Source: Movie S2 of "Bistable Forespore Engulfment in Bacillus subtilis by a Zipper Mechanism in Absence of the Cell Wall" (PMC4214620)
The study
In sporulation, B. subtilis divides into a large mother cell and a small forespore, and the mother-cell membrane can move around the forespore. The authors combine image analysis and simulations to study this when the cell wall is removed with the enzyme lysozyme.

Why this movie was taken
It is part of the analysis of membrane arrangement where mother cell and forespore meet. Top left, FM 4-64 (red), which stains all membranes exposed to the medium. Top right, SpoIIIJ-GFP (green), made only in the mother cell and located in its membrane. Bottom, contours of one analysed cell (large, mother cell; small, forespore) for FM 4-64 (left) and GFP (right). Colours and numbers give intensity divided by the average for single mother membrane far from the boundary, an estimate of stacked membrane layers (scale 0 to 5). Medial focal plane; 30 frames over 21.75 min, about 45 s apart. No clock or scale bar; time since lysozyme addition is not stated.

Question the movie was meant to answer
How is membrane signal distributed along the mother-cell and forespore contours in each channel, and does it change over time?

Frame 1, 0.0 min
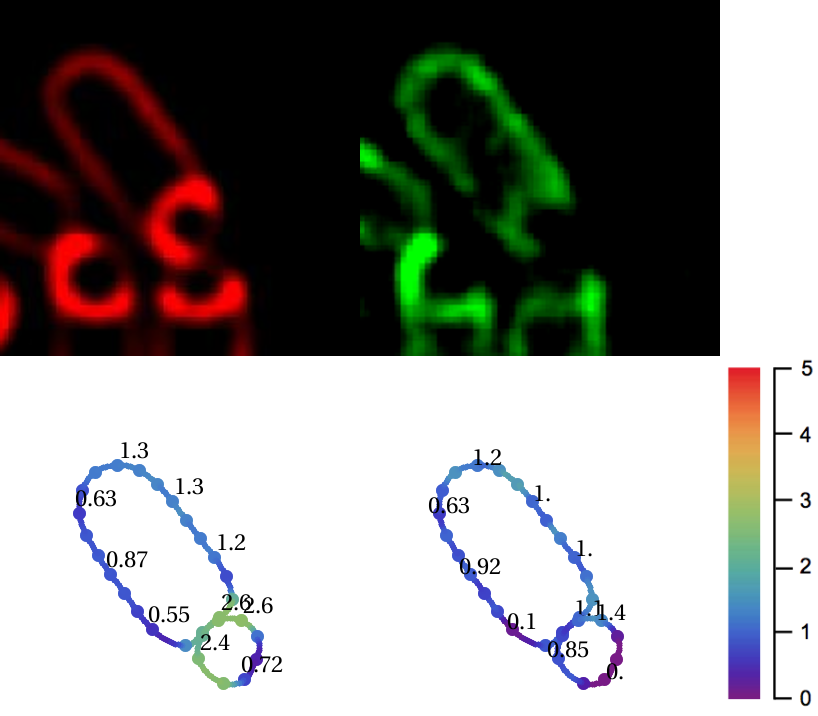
Each sporangium here is two cells in one: a large mother cell and a small forespore, separated by a polar septum. Normally the mother-cell membrane migrates around the forespore, like phagocytosis, until it encloses it in two membranes. In walled cells, peptidoglycan remodelling at the leading edge of that membrane drives this (PMC5158138). Once lysozyme removes the wall, forespore SpoIIQ binding mother-cell SpoIIIAH across the gap, a zipper-like interaction, can complete it (PMC12720343). The movie tests how many membrane layers lie along the interface, and whether that changes. FM 4-64 counts both cells' membranes, while SpoIIIJ-GFP counts only the mother's, so a simple double layer should read about 2 and 1.

The analysed sporangium is already partly engulfed. FM 4-64 forms a thick cup around about 240° of the forespore, at 2.4–2.6, while its outer pole reads 0.72, close to one bare forespore membrane. SpoIIIJ-GFP reads about 0.85–1.4 along much of the cup and 0 at the outer pole, so the mother's membrane has not reached there. One arm of the cup is strong in FM 4-64 but weak in GFP, perhaps because of the adjacent sporangium or uneven SpoIIIJ. Mother-cell flanks vary from 0.55 to 1.3 in FM 4-64, so an excess over 2 is not firm evidence of extra folds. Neighbouring sporangia also carry cups.

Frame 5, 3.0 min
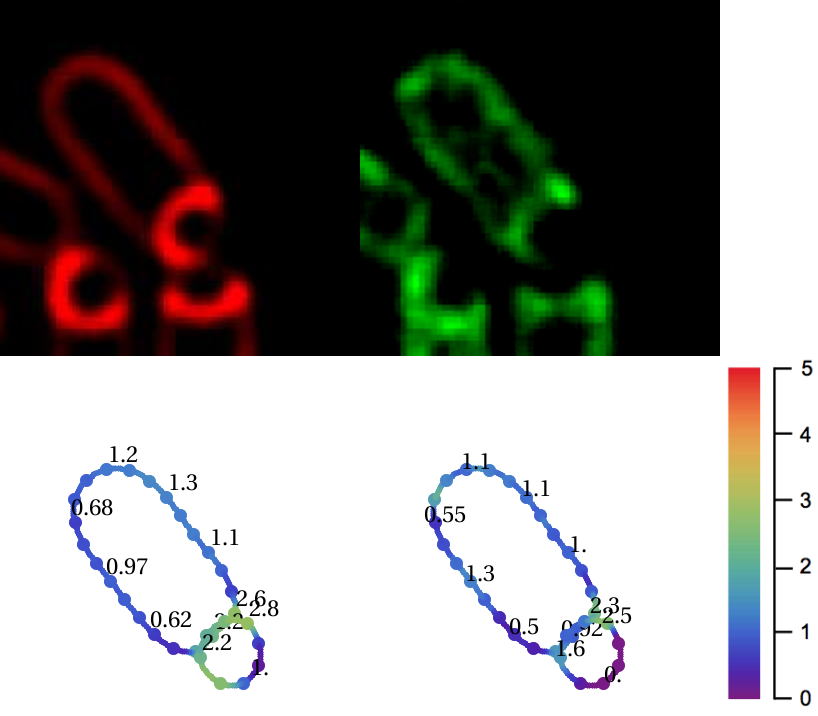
Over these three minutes the mother-cell membrane holds its position around the forespore, with no resolvable advance. The FM 4-64 cup keeps its extent, about 240° of the forespore, at 2.2–2.8, and SpoIIIJ-GFP still reads 0 at the outer pole. FM 4-64 at that pole stays at or below about one forespore membrane.

One expectation from the first note needs refining: 2 and 1 apply to the septum, but along an engulfing arm the mother's membrane doubles back on itself, so a flattened fold should read about 3 and 2. The arm continuous with the brighter flank now reads 2.8 and 2.5, roughly that arrangement. However, GFP there wavered between 1.3 and 1.7 before jumping in this last frame, while FM 4-64 barely moved. An added mother-membrane layer should raise both, so the bright focus is more likely local SpoIIIJ clustering or noise in this patchy signal than new folding. The stable FM 4-64 profile suggests a standing membrane arrangement, perhaps held by SpoIIQ–SpoIIIAH binding, which is not labelled here.

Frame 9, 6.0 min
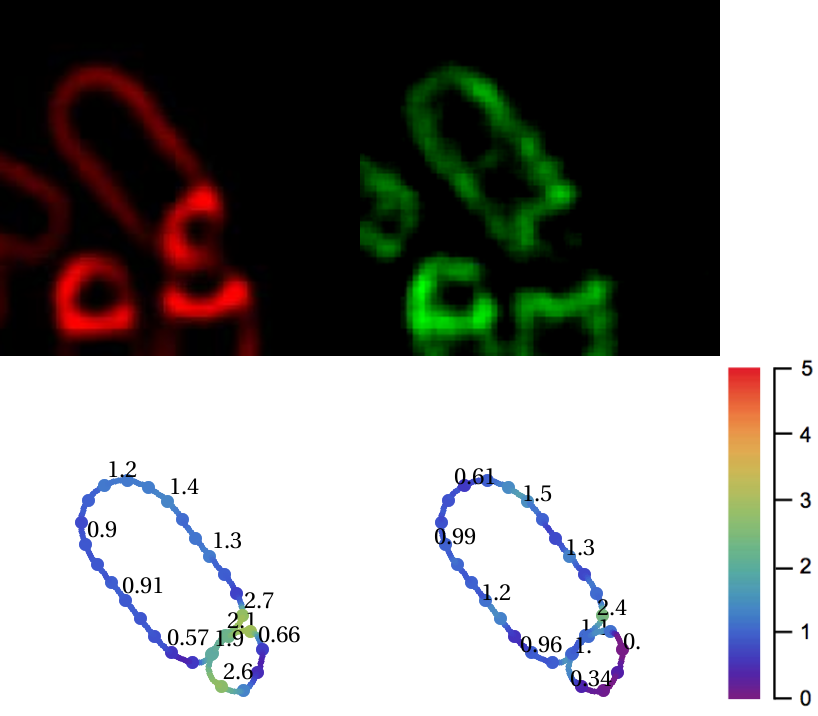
The analysed mother cell does not hold its cup: after 3.8 min it partly withdraws it, then begins to push out again. The FM 4-64 cup shrinks from about 240° of the forespore to 180° by 5.2 min, mostly because the arm away from the GFP focus pulls back. Its FM 4-64 falls from about 2.6 to 1.0, a bare forespore membrane, and its SpoIIIJ-GFP drops to 0. The other arm gains nothing, so retraction fits better than rotation of the cup. The mother cell lengthens by about 5% meanwhile, as if membrane from the fold rejoined its surface. By 6.0 min the withdrawn arm is back at 2.6 and the cup near 225°, though GFP there is only 0.34. SpoIIQ–SpoIIIAH has been proposed as a ratchet against such backsliding (PMC5158138), so bonds near this edge are probably few. The septal face stays at about 2 in FM 4-64 and 1.0–1.1 in GFP by 6.0 min, as one membrane from each cell predicts.

In the sporangium beside it, the mother cell keeps engulfing. Its SpoIIIJ-GFP went from an open cup to a nearly closed ring, faint over the forespore's outer pole at first and continuous there by 6.0 min, and FM 4-64 strengthens along the same pole. One arm leads. Such asymmetric, minutes-scale advance fits zipper-like capture, though neither protein is visible. Why the two cells differ is unclear.

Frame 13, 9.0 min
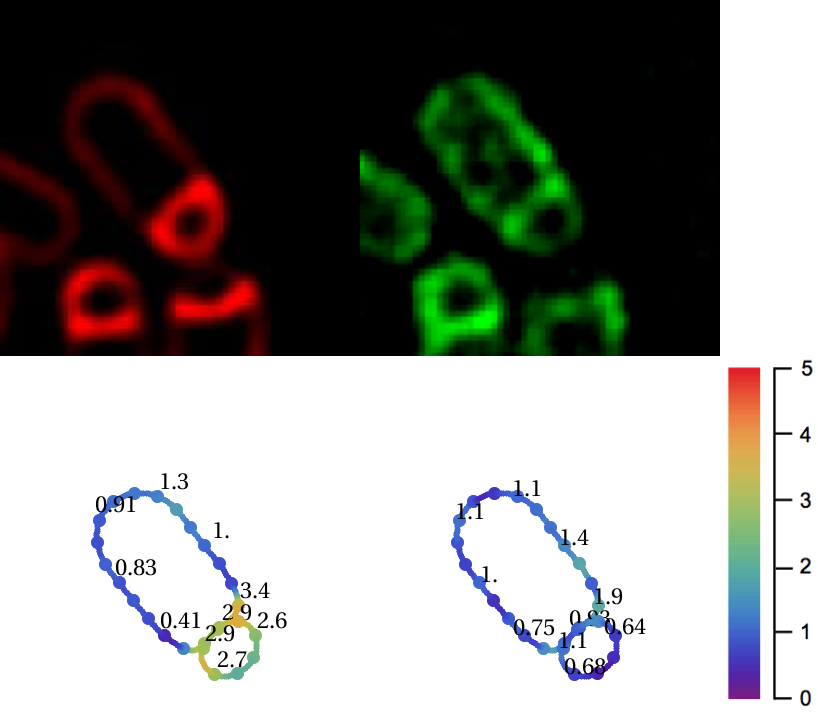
The analysed mother cell now engulfs its forespore. At 6.8 min FM 4-64 leaps ahead on the arm that held the GFP focus, from 0.66 to 2.6; the cup covers about 270°, and by 7.5–8.2 min every part of the forespore contour carries more than a single membrane. SpoIIIJ-GFP follows that arm first, fills the opposite side last and forms a faint, still patchy ring by 9.0 min. An advance within about two minutes of a retraction argues against a permanent stall and fits zippering once some barrier is passed, though the trigger is not visible.

The outer pole now reads about 2.6 in FM 4-64, near the 3 expected for forespore membrane plus a mother-cell fold. GFP reads only 0.64, not 2, so SpoIIIJ probably enters the new membrane poorly or slowly. The septal face rises from about 2 to 2.9 without GFP, but its own FM 4-64 brightness barely changes while the mother-membrane reference dims by about 30%, so this is no evidence for extra folds.

The mother cell shortens by about a fifth between 6.0 and 7.5 min, as the arms advance, consistent with giving up surface membrane. Because it does not widen, it also seems to lose volume, unless it tilts out of the plane. The neighbouring ring is now closed. The third sporangium goes the other way: one arm of its cup shrinks to nothing by about 8.2 min, leaving a lopsided cup.

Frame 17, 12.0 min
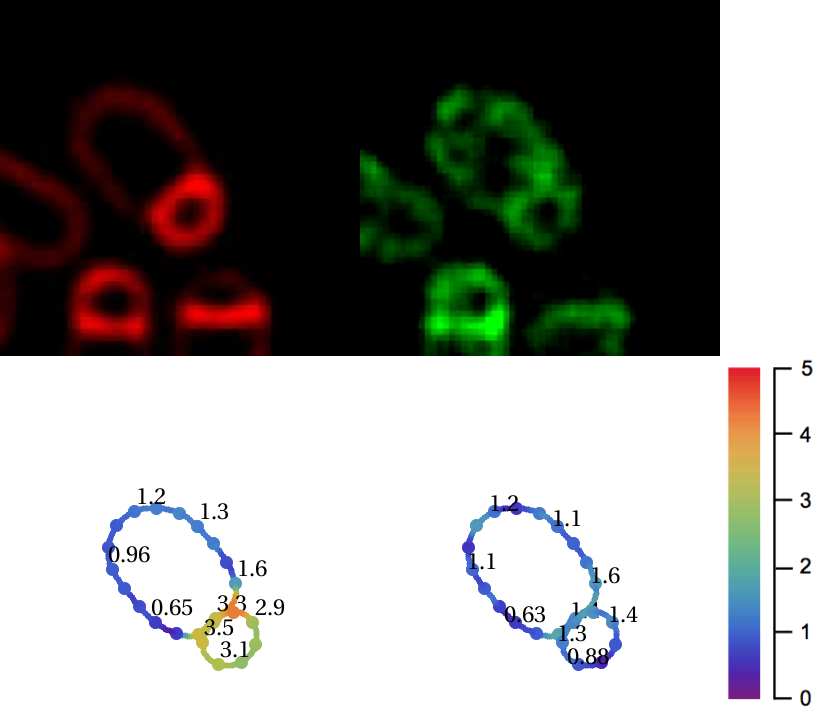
The mother cell has finished its fast advance and now settles around the enclosed forespore. FM 4-64 at the forespore's outer pole edges up from 2.6–2.7 to 2.9–3.1, near the 3 expected for one forespore membrane plus a mother-cell fold. The septal face also climbs, to 3.3–3.5. Most of both increases comes from the denominator: the mother-membrane reference dims by about a tenth more, while the septal face stays as bright as before and the outer pole brightens only slightly. A growing stack of membrane is therefore not needed, and the septal GFP peak at 11.2 min does not last. SpoIIIJ-GFP lags but rises on the leading-arm side from 0.6 to 1.4 over the last two frames, and its mean over the outer half climbs from about 0.5 to 0.85, suggesting slow entry. Whether the fold has pinched off cannot be seen.

The mother cell grows shorter and rounder, as expected of a wall-less cell that has spent membrane on engulfment.

The third sporangium loses its remaining arm: its tilted cup flattens between 9.8 and 11.2 min, exposing a faint, apparently single forespore membrane. With one arm already gone, the second has probably retracted too, perhaps because too few SpoIIQ–SpoIIIAH bonds held it, though cell tilting could contribute.

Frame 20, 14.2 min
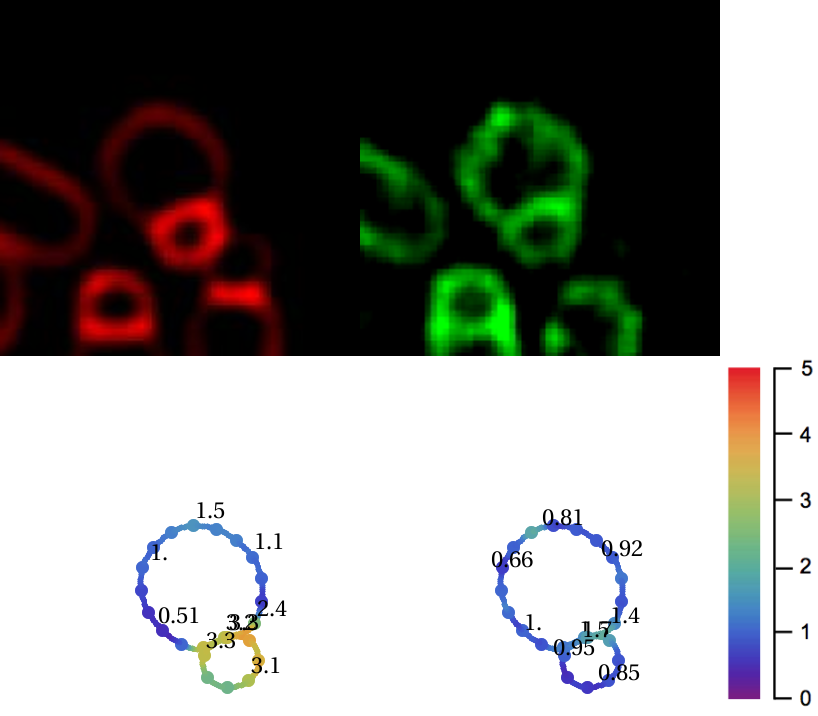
The analysed mother cell rounds from an oval to a near-sphere, its length-to-width ratio falling from about 1.5 to 1.06. It widens as it shortens, so its outline implies little change in volume. This is how a wall-less protoplast should relax, since a sphere encloses its volume with the least membrane. Because this rounding follows most of the engulfment, residual wall loss and membrane tension probably drive it more than new demand from the fold.

The forespore remains enclosed. Its septal face peaks at 4.2 in FM 4-64 at 13.5 min and returns to about 3.3, but its own brightness hardly changes; the mother-membrane reference is near its dimmest at the peak and then recovers. With no matching SpoIIIJ-GFP rise, this gives no support for extra folds. The leading-arm GFP falls from 1.4 to 0.85, and the outer half as a whole stops rising, at about 0.8. Slow entry has paused well short of 2, so partial SpoIIIJ exclusion or patchiness remains possible.

The third sporangium changes abruptly after 13.5 min: its septum narrows by about a third, the forespore bulges out as a faint, nearly GFP-free sphere, and the mother cell rounds beneath it. Yielding of the remaining wall probably released both cells. Flat septal contact with no arms strengthens retraction over tilting. The second ring stays closed.

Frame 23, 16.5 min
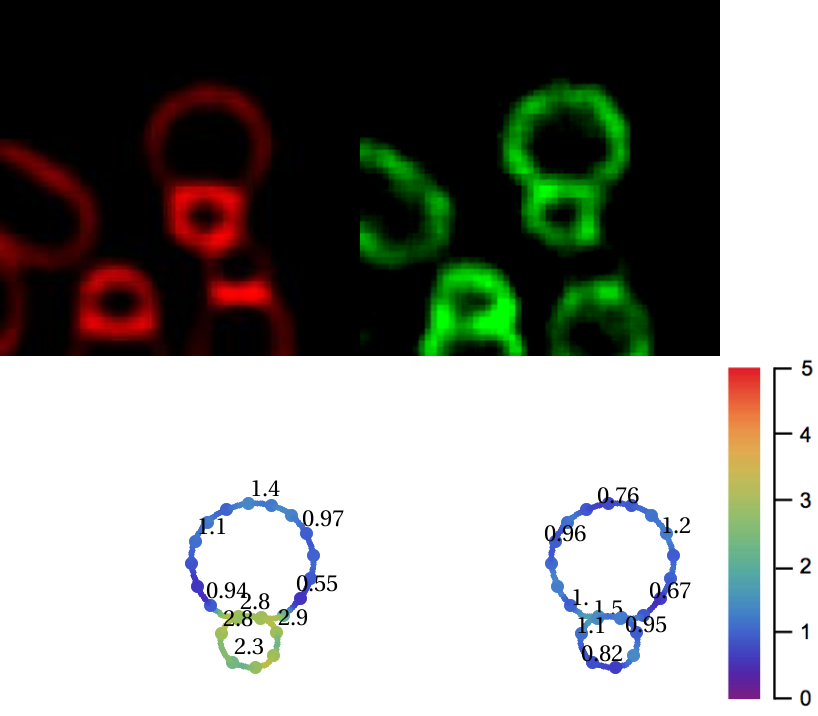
The wall-less mother cell now holds its engulfed forespore as a stable two-lobed body, and its remaining mobility is mostly mechanical. It keeps its rounded shape while its long axis turns gradually, by about 13° up to 15.8 min. Then within 45 s the whole sporangium jumps by about a third of a mother-cell diameter and turns as far again. Loss of residual wall tethering, or a push from the third sporangium's forespore, could have freed it.

The FM 4-64 ring stays closed through this move, so the fold is firmly held. The asymmetry, about 3.5 on the leading-arm side against about 2 at the outer pole, relaxes to 2.3–2.9 once the cell reorients. Tilt or the adjacent forespore's membrane probably contributed to that earlier excess, which further weakens the case for extra folds. SpoIIIJ-GFP at the outer pole dips to 0.43 and recovers to 0.82, never nearing 2.

The second mother cell flares below its enclosed forespore, probably as its wall also yields. The third septum stays flat, without a convincing new arm.

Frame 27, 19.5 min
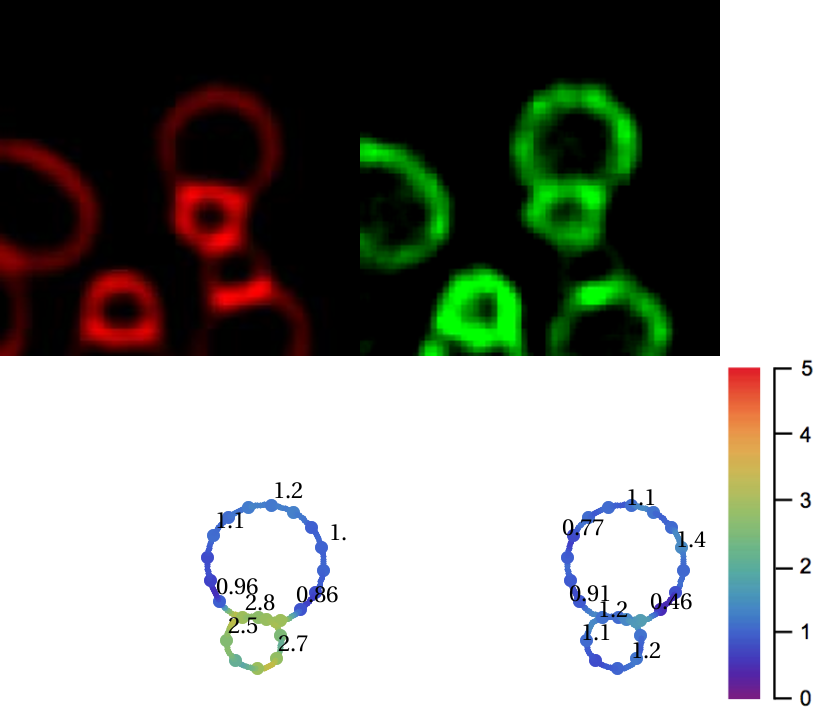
The engulfed state persists: the mother cell keeps its forespore wrapped, with no lasting change in layering. FM 4-64 stays near 2.8–3 at the septal face and settles at about 2.0–2.3 at the outer pole. Its brightest outer spot stays where the forespore abuts the third sporangium's forespore, supporting an added contribution from that membrane rather than a growing fold. SpoIIIJ-GFP concentrates at one mother–forespore junction at 17.2–18.0 min, fades there, then is slightly stronger at the opposite one by 19.5 min. Without matching FM 4-64 changes, this wandering signal fits mobile SpoIIIJ patches or noise. Averaged over the forespore's outer half, however, GFP has risen from about 0.75 at 14–16 min to a steady 1.0. That favours slow filling of the new membrane to a plateau, still short of 2, over lasting strong depletion.

The surrounding cells keep relaxing, probably as wall remnants yield. The oval neighbour becomes rounder, and the third mother cell swells to one side, tilting its septum. Faint GFP intermittently outlines its forespore, but without stronger FM 4-64 this is no convincing renewed engulfment; dye bleed-through is possible. The second ring stays closed.

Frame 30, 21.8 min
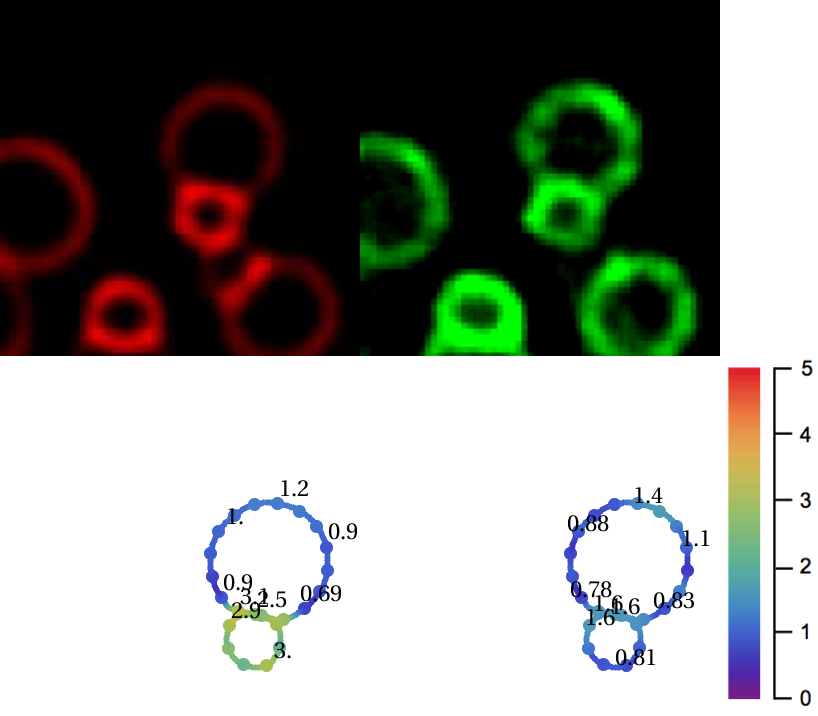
The third sporangium loses its last elongated form: between 20.2 and 21.0 min its mother cell rounds into a near-sphere and swings aside, tilting the septum with it. After slower swelling, a jump within 45 s suggests that a remaining wall constraint gave way. The septum dims by about a fifth in FM 4-64 and shortens as it turns, but it stays flat and brighter than the flanks, so the two cells remain joined without new engulfing arms. Its forespore shrinks to a faint wedge in this plane; squeezing, volume loss or rotation out of focus could each explain that, and rotation would also dim the septum.

The analysed forespore stays enclosed. FM 4-64 at its outer bright spot eases only from 3.3 to 3.0 as the adjacent forespore changes, so that neighbour probably adds little now. SpoIIIJ-GFP at the septal face reaches 1.6 in the last two frames while FM 4-64 stays at 2.5–3.1, again suggesting redistribution or noise; over the outer half it stays near 1.0. Overall, the cup became a lasting ring, with an outer side compatible with one mother-cell fold. The remaining septal excess over 2 and an outer GFP of half the expected value are unexplained.

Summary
In wall-less *B. subtilis* sporangia, the mother-cell membrane spreads around the forespore. Other work attributes this to SpoIIQ–SpoIIIAH zippering (PMC5158138), which is not labelled here. The analysed sporangium first held a cup over about 240° of the forespore, with no SpoIIIJ-GFP at the outer pole. Between 3.8 and 5.2 min one arm retracted, in both channels, to about 180°, while the mother cell lengthened slightly. It then reversed: the arms re-extended at 6 min, FM 4-64 encircled the forespore by 7.5–8.2 min, and a fainter GFP ring followed by 9–11 min. The ring persisted to 21.8 min; membrane fission cannot be judged. The mother cell shortened by about a fifth between 6 and 7.5 min and became nearly spherical by 14.2–16.5 min, probably as engulfment used membrane and wall remnants yielded.

Neighbours took different courses. The second sporangium nearly closed its ring by 6 min and kept it. The third lost one arm by 8.2 min and the other by 11.2 min, keeping a flat septum; its mother cell rounded by 21 min.

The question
The movie answers this partly. The distribution clearly changes. At 0–6 min FM 4-64 reads about 1.9–2.7 along the cup and 0.3–0.7 at the outer pole, while GFP is mostly near 1 along the cup and 0 at that pole. From 9 min FM 4-64 surrounds the forespore, mostly at 2–3.5, whereas GFP over its outer half rises only from about 0.5 to a plateau near 1 by 16.5 min. Mother flanks stay mostly near 1 in both. The frames at 3, 5.2, 9 and 16.5 min show this best. An outer FM 4-64 value near 3 fits one mother-cell fold over the forespore, but it later falls to about 2.0–2.4 at the pole and GFP stays short of the expected 2. The septal climb from 2 to 4.2 in FM 4-64 is mainly a dimming reference: mother-flank brightness falls by about 40% from 6 to 12–13 min while the septal face hardly changes. Flank variation, blur and one analysed cell prevent exact layer counts. No lasting extra folds are supported.

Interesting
1. Engulfment here is reversible before it commits: an arm backs off, returns and closes the ring within about three minutes. A barrier, such as residual wall or a shortage of binding partners at the edge, may have yielded. The timing is clear; the cause is a guess. In the same study's sucrose movie a sporangium also flattens its cup and later closes a ring. Image labelled SpoIIQ, SpoIIIAH and peptidoglycan together, and vary lysozyme dose.

2. SpoIIIJ-GFP enters the ring minutes after FM 4-64 and levels off near half the expected value. SpoIIIJ may enter the fold slowly or incompletely, or blur, dye enrichment and normalisation may distort the ratio. The lag is fairly certain; lasting depletion is not. Compare a second mother-cell membrane reporter, use FRAP across the junction, and count layers by cryo-electron tomography.

3. The third sporangium's cup flattens one arm at a time, exposing its forespore, and no arms convincingly return. Zippering may be reversible when bonds are too few. Retraction is fairly likely, though tilting could contribute; without sucrose, in the same study, a nearly closed ring also opens back to a flat septum. Three-dimensional imaging would separate these; titrating SpoIIQ or SpoIIIAH should change retraction frequency if bonds hold the arms.

